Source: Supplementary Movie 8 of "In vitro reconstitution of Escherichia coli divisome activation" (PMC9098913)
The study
The authors put purified E. coli cell-division proteins on glass-supported lipid bilayers (no cells) and image them by TIRF microscopy. They compare wild-type FtsA, which links FtsZ filaments to the membrane, with the known hyperactive mutant FtsA R286W.

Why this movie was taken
It follows the mutant FtsA together with the cytoplasmic peptide of FtsN, a later division protein. The His-tagged peptide was first attached to bilayers with 0.25% Tris-NTA lipids; FtsA R286W and 1.25 µM FtsZ were then added. FtsZ is not shown. Top row, cyan: FtsA R286W (row label says Cy5, caption and methods say Cy3). Bottom row, magenta: Cy5-labelled FtsN peptide, same field. Columns, left to right: 0.1, 0.2, 0.4 and 0.8 µM FtsA R286W. Acquired at 2 s per frame. Clocks are printed on the first two columns only; both start at 00:00 min but end differently (07:38 and 11:02), so columns may not share one time base. Scale bars 5 µm.

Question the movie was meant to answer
How are FtsA R286W and the FtsN peptide distributed on the membrane over time, how do the two signals compare, and does this depend on the FtsA concentration?

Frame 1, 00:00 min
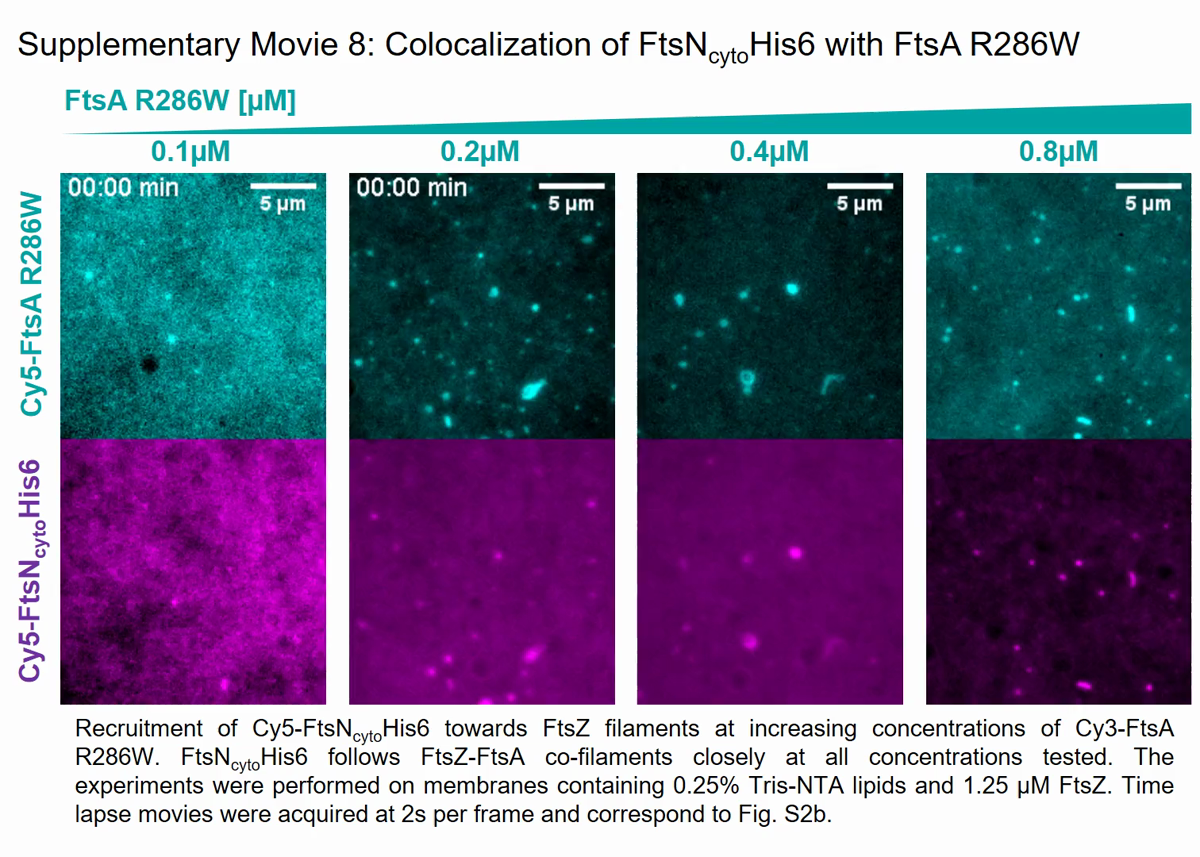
This is a stripped-down division machine on one flat membrane. FtsZ polymerises with GTP into treadmilling filaments, and FtsA, an actin homologue, binds FtsZ's C-terminal tail and holds the filaments on the bilayer through its amphipathic helix. In the cell, FtsN is a transmembrane protein whose short cytoplasmic tail binds FtsA, helping to activate division. Here a His-tag on Tris-NTA lipids replaces its transmembrane anchor, so the peptide should diffuse laterally and gather wherever FtsA holds it. R286W is thought to favour the active state by weakening or changing FtsA self-interaction. The test is whether the peptide copies the FtsA pattern, and at which FtsA doses.

No filament network is present at any dose. In the companion movie with labelled FtsZ, FtsZ is still absent at this point, so this recording too probably begins before FtsA and FtsZ are added. At 0.1 µM both signals are a mostly diffuse, uneven layer. From 0.2 µM up, compact clusters, a few ring-like or bent at 0.4 µM, stand out in the FtsA signal, and many also carry peptide. They are probably deposits already on the membrane that show in both signals, so their overlap says nothing about recruitment to filaments. Brightness cannot be compared between columns without knowing the display scaling.

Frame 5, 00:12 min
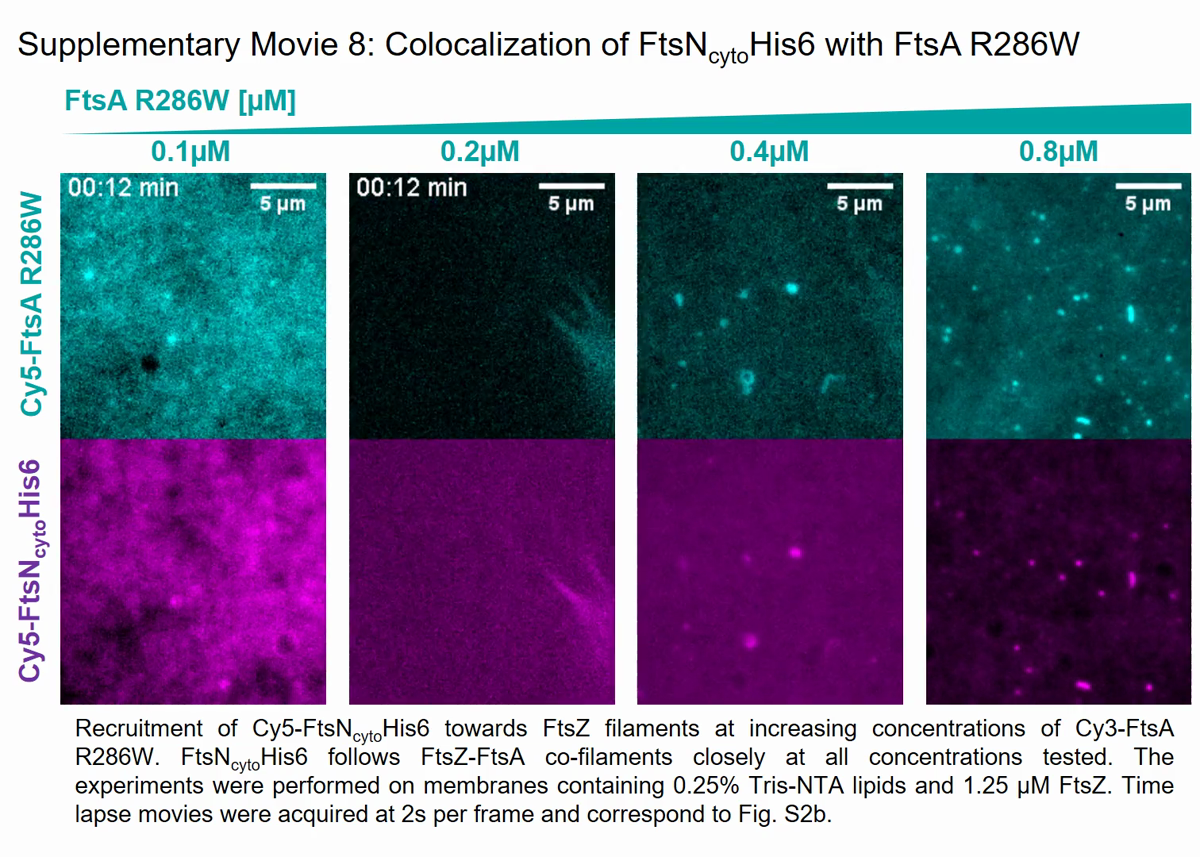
The membranes are being disturbed before any filaments form, probably as FtsA R286W and FtsZ are pipetted in. At 0.2 µM a splayed, fan-like glare appears at one edge of the field, faint in both signals by 00:06 and clearer by 00:12. Co-filaments of FtsA and peptide would also match in this way, but the companion recordings with wild-type FtsA and with labelled FtsZ show similar glare at the edge of the field just before their networks appear. It is therefore no evidence of recruitment.

The earlier clusters there fade all together and in both signals within about 10 s. FtsA redistributing into filaments might contribute, but such uniform loss fits the membrane leaving focus much better, so I would not call it disassembly. The peptide keeps an even background, as expected of an anchored, freely diffusing layer, though blur alone would give the same.

At 0.4 µM, clusters dim slightly as a faint haze appears near one edge. At 0.1 µM, both layers become somewhat patchier, while 0.8 µM is essentially unchanged.

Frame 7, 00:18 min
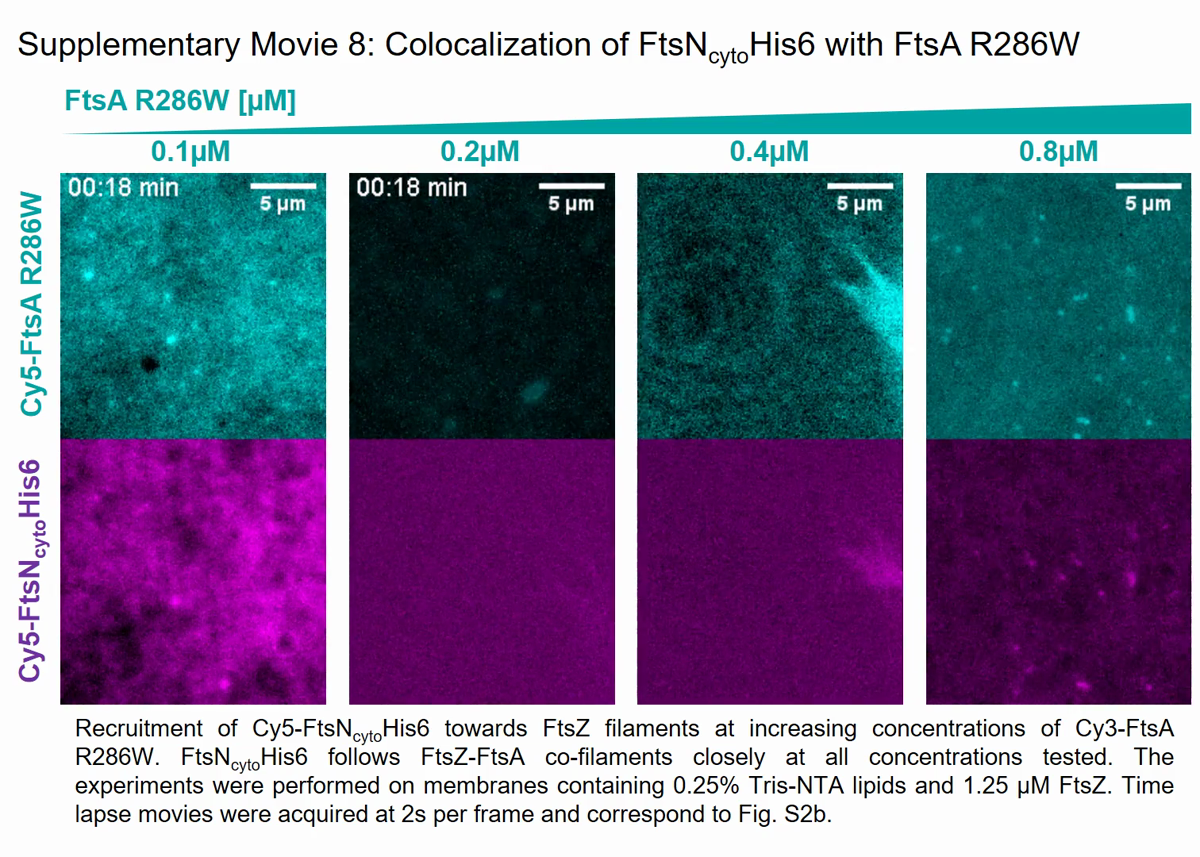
No dose yet shows FtsA R286W organised into a filament network, so these seconds precede visible co-assembly with FtsZ. The fan at 0.2 µM almost vanishes from both signals by 00:18, while a very similar fan brightens at the same edge of the separate 0.4 µM membrane as its clusters disappear. Filaments nucleating independently should not repeat one shape and place, which strengthens the reading of stray light or defocus during protein addition.

At 0.2 µM, FtsA leaves a few blurred patches without a clear peptide match, possibly the old clusters out of focus. At 0.8 µM, clusters fade in place in both signals as the FtsA layer looks more even. FtsA exchanging into the layer is possible, but the simultaneous loss again suggests focus. At 0.1 µM, both uneven layers are essentially unchanged.

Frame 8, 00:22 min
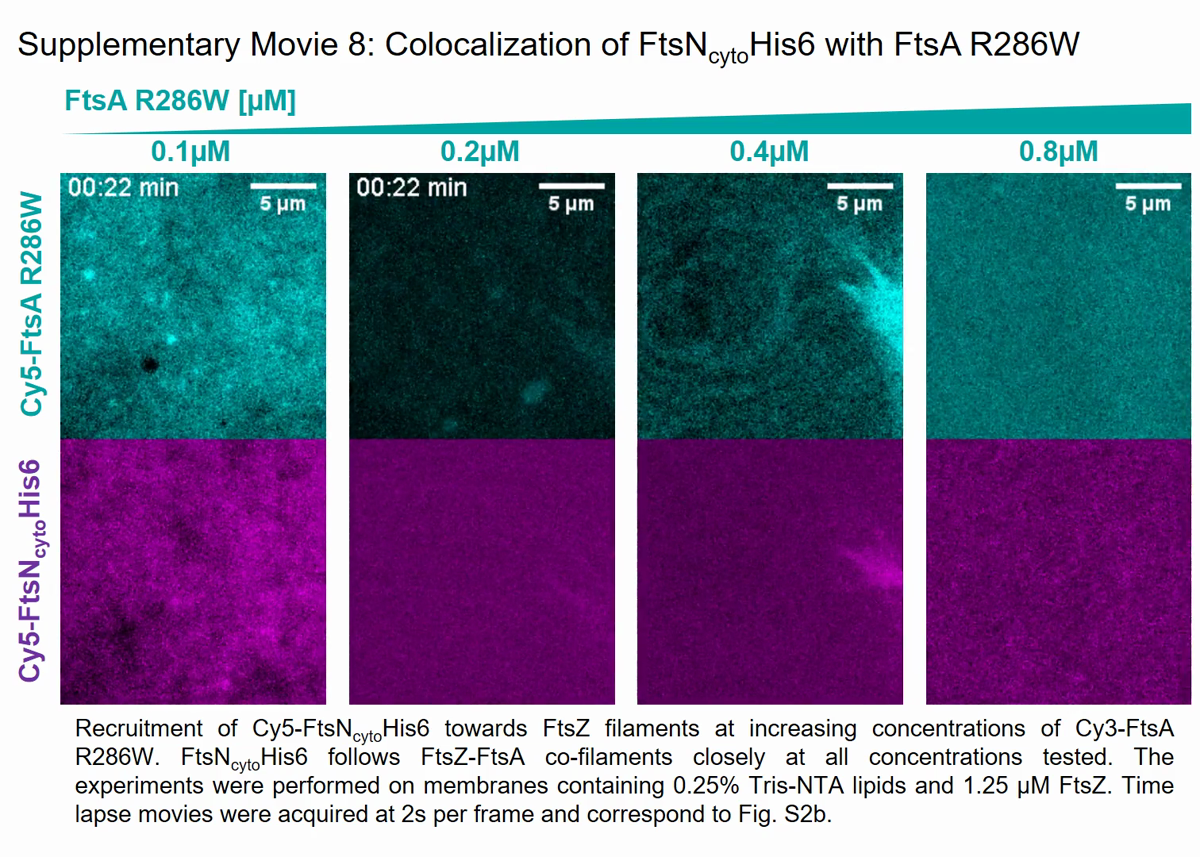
FtsA R286W still has not organised into a resolvable filament network at any dose, so these frames show no recruitment of the peptide to filaments. At 0.8 µM, the last compact clusters are gone from both signals by 00:22, leaving a nearly even FtsA layer and a finely grained peptide layer. FtsA binding across the membrane between clusters could even out the first signal, but would not remove peptide-rich spots everywhere within about 4 s. A focus change, or a disturbance as protein is added, remains likelier than dissolving assemblies. The peptide's grain is too close to noise to call early filaments.

At 0.4 µM, the fan persists in both signals while FtsA shows faint concentric bands that the peptide lacks. These look more like interference fringes than curved filaments, which supports the stray-light reading. At 0.2 µM, a trace of the fan returns. At 0.1 µM, FtsA keeps its pattern and one dark gap, perhaps a membrane defect, while the peptide's patches lose some contrast.

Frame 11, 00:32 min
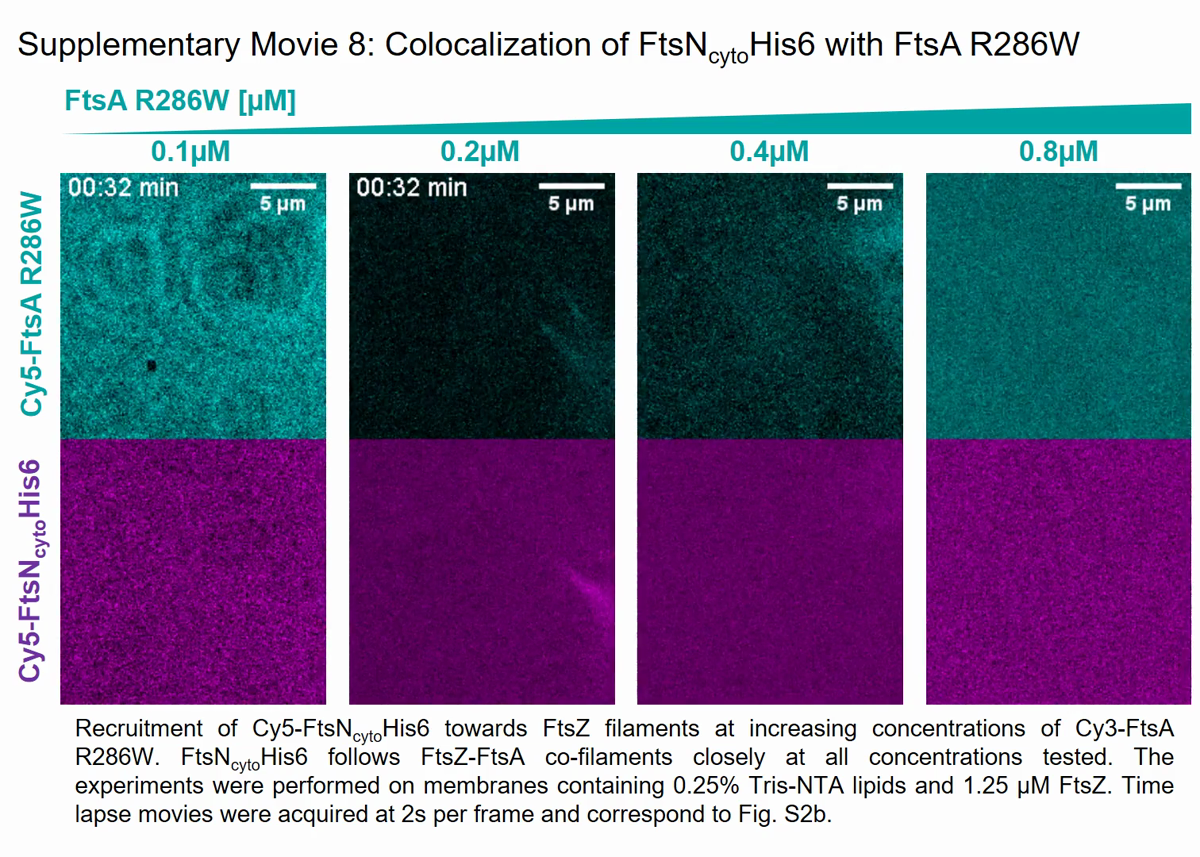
FtsA R286W and the FtsN peptide both look disorganised at every dose, so recruitment to filaments is still undemonstrated. At 0.1 µM, the peptide's patches are gone by 00:26, leaving only fine grain, while FtsA loses its bright spots and then shows concentric bands by 00:28. Lateral diffusion could smooth a lipid-anchored peptide, but it would not also erase FtsA's spots or draw rings like those seen earlier on the separate 0.4 µM membrane. A focus change with interference fringes fits better. The dark gap in FtsA stays sharp and in place but has no peptide match, so I now doubt it is a membrane defect.

At 0.2 µM, the fan returns in both signals by 00:26, then weakens in FtsA while staying clear in the peptide, again unlike stable co-filaments. At 0.4 µM, the fan blurs into haze that has mostly faded by 00:32. At 0.8 µM, both layers are essentially unchanged.

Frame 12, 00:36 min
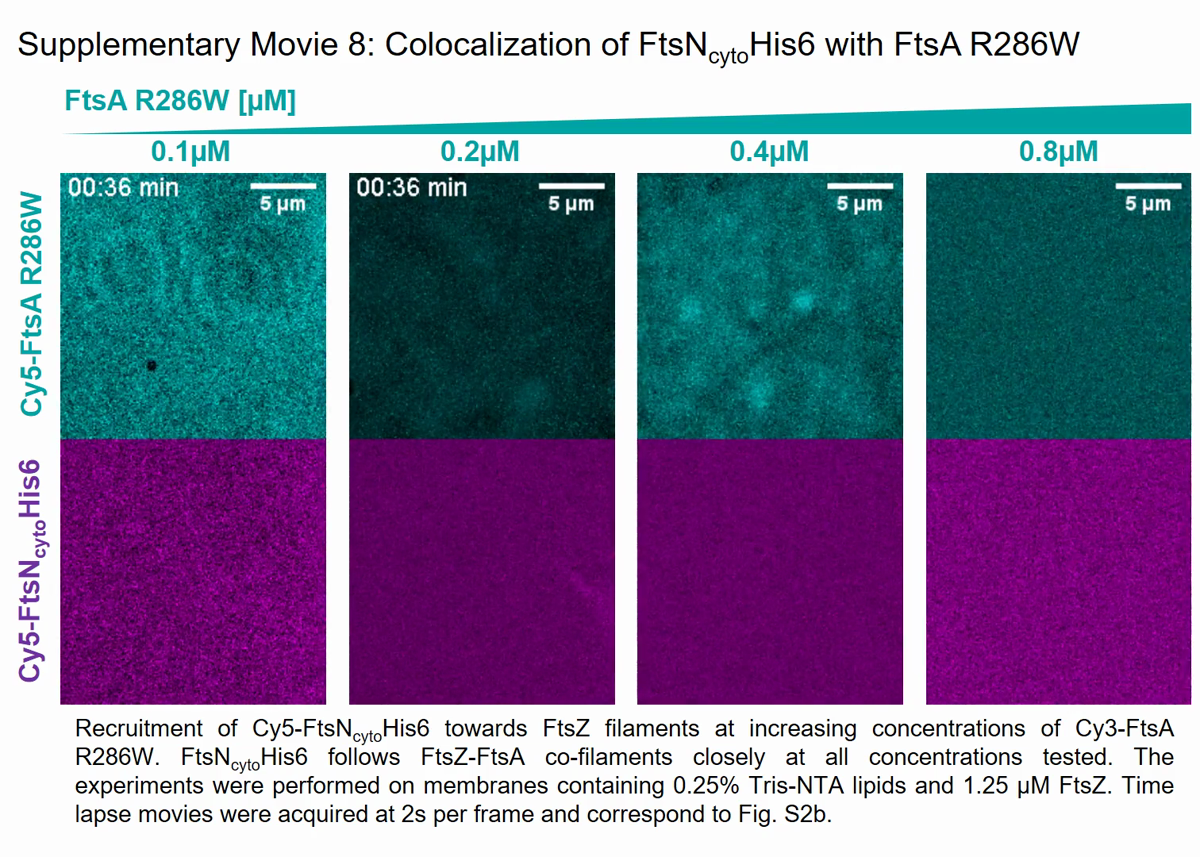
At 0.4 µM, FtsA R286W signal rises across the whole field within about 4 s and shows several blurred patches, a micron or two wide, while the FtsN peptide stays even. The patches are rounded, and they repeat the arrangement of the clusters seen at 00:00, displaced together by about 1.4 µM-scale drift of the field (roughly 1.4 µm). They are therefore the old deposits coming back into focus after the stage moved, not new assemblies, and they had not dissolved. The rise between them is different: that space was dark at 00:00, so FtsA has probably now arrived, on the membrane or in the solution just above it. The even peptide gives no sign of recruitment yet, though it is still too blurred to judge.

At 0.2 µM, the fan disappears from FtsA and shrinks to a trace in the peptide, too fleeting for stable co-filaments, and FtsA keeps one faint blurred patch that the peptide lacks. At 0.1 µM, FtsA's rings weaken into faint streaks around the unchanged dark gap, consistent with shifting fringes. At 0.8 µM, FtsA dims slightly and evenly, but neither layer becomes organised.

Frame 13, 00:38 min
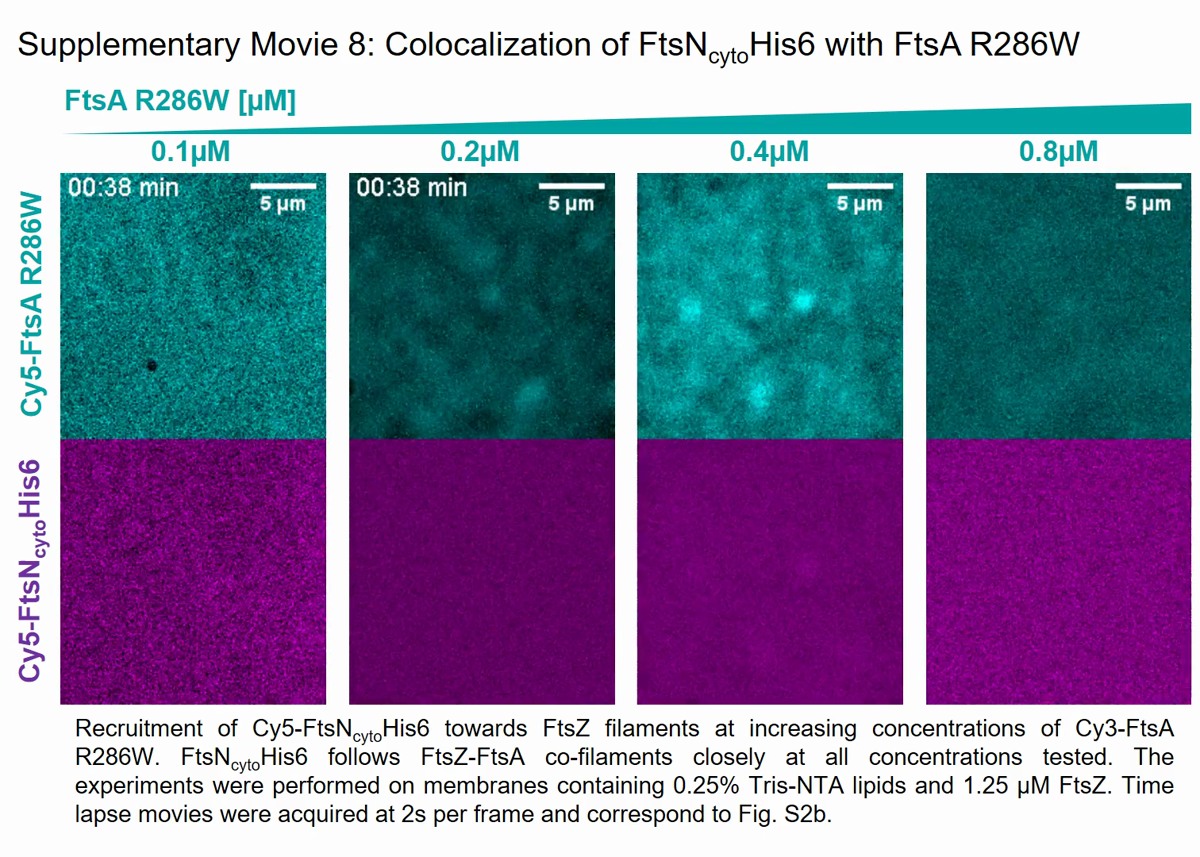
At 0.4 µM, the FtsN peptide begins to show the same deposits as the FtsA R286W signal. FtsA brightens again and its patches sharpen without moving, while the peptide shows a faint spot under the brightest patch and perhaps traces under one or two others. That spot carried peptide at 00:00 too, so its return marks focus recovering rather than recruitment to filaments.

The FtsA between the patches keeps rising, and at 0.2 µM it also rises within 2 s, here with soft, micron-wide patches. It is now brighter between patches than at 00:00, so FtsA binding from solution probably contributes alongside refocusing. At 0.2 µM the peptide loses its last trace of the fan and stays even. It was already on the membrane, so FtsA binding should redistribute it rather than brighten it overall.

At 0.8 µM, FtsA becomes only slightly uneven. At 0.1 µM, its streaks weaken around the unchanged dark gap. Neither peptide layer responds.

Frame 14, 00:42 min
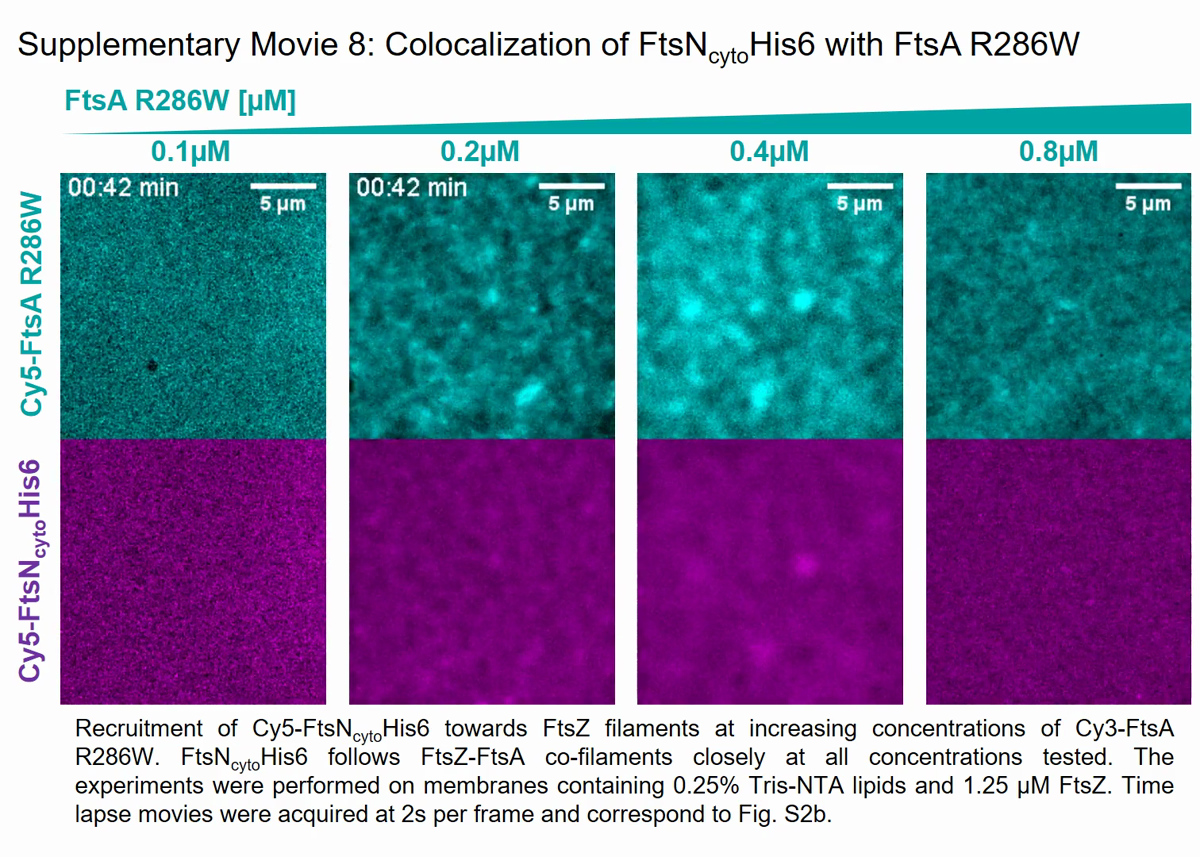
FtsA R286W now forms a membrane-wide mottled pattern at 0.2 µM, with short, curved strands linking brighter patches around darker gaps. This is the first plausible sign of co-assembly with FtsZ, although no single filaments are resolved. Refocusing probably reveals part of this within 4 s, but the mesh differs from the scattered clusters at the start, so FtsA has also bound and organised while the membrane was out of focus.

The FtsN peptide is not lagging behind. At 0.2 µM its faint mottling already follows the FtsA mottling across the field (correlation about 0.75), and at 0.4 µM nearly as well, on top of the brighter spots at the old deposits. Because the anchored peptide was spread evenly before, this is what capture by newly arrived FtsA should look like, while its high background is consistent with much of it remaining unbound.

At 0.8 µM, FtsA brightens into a finer, partly fibrous texture, and the peptide shows a weaker, still noisy match. At 0.1 µM, neither layer becomes organised and the two do not match.

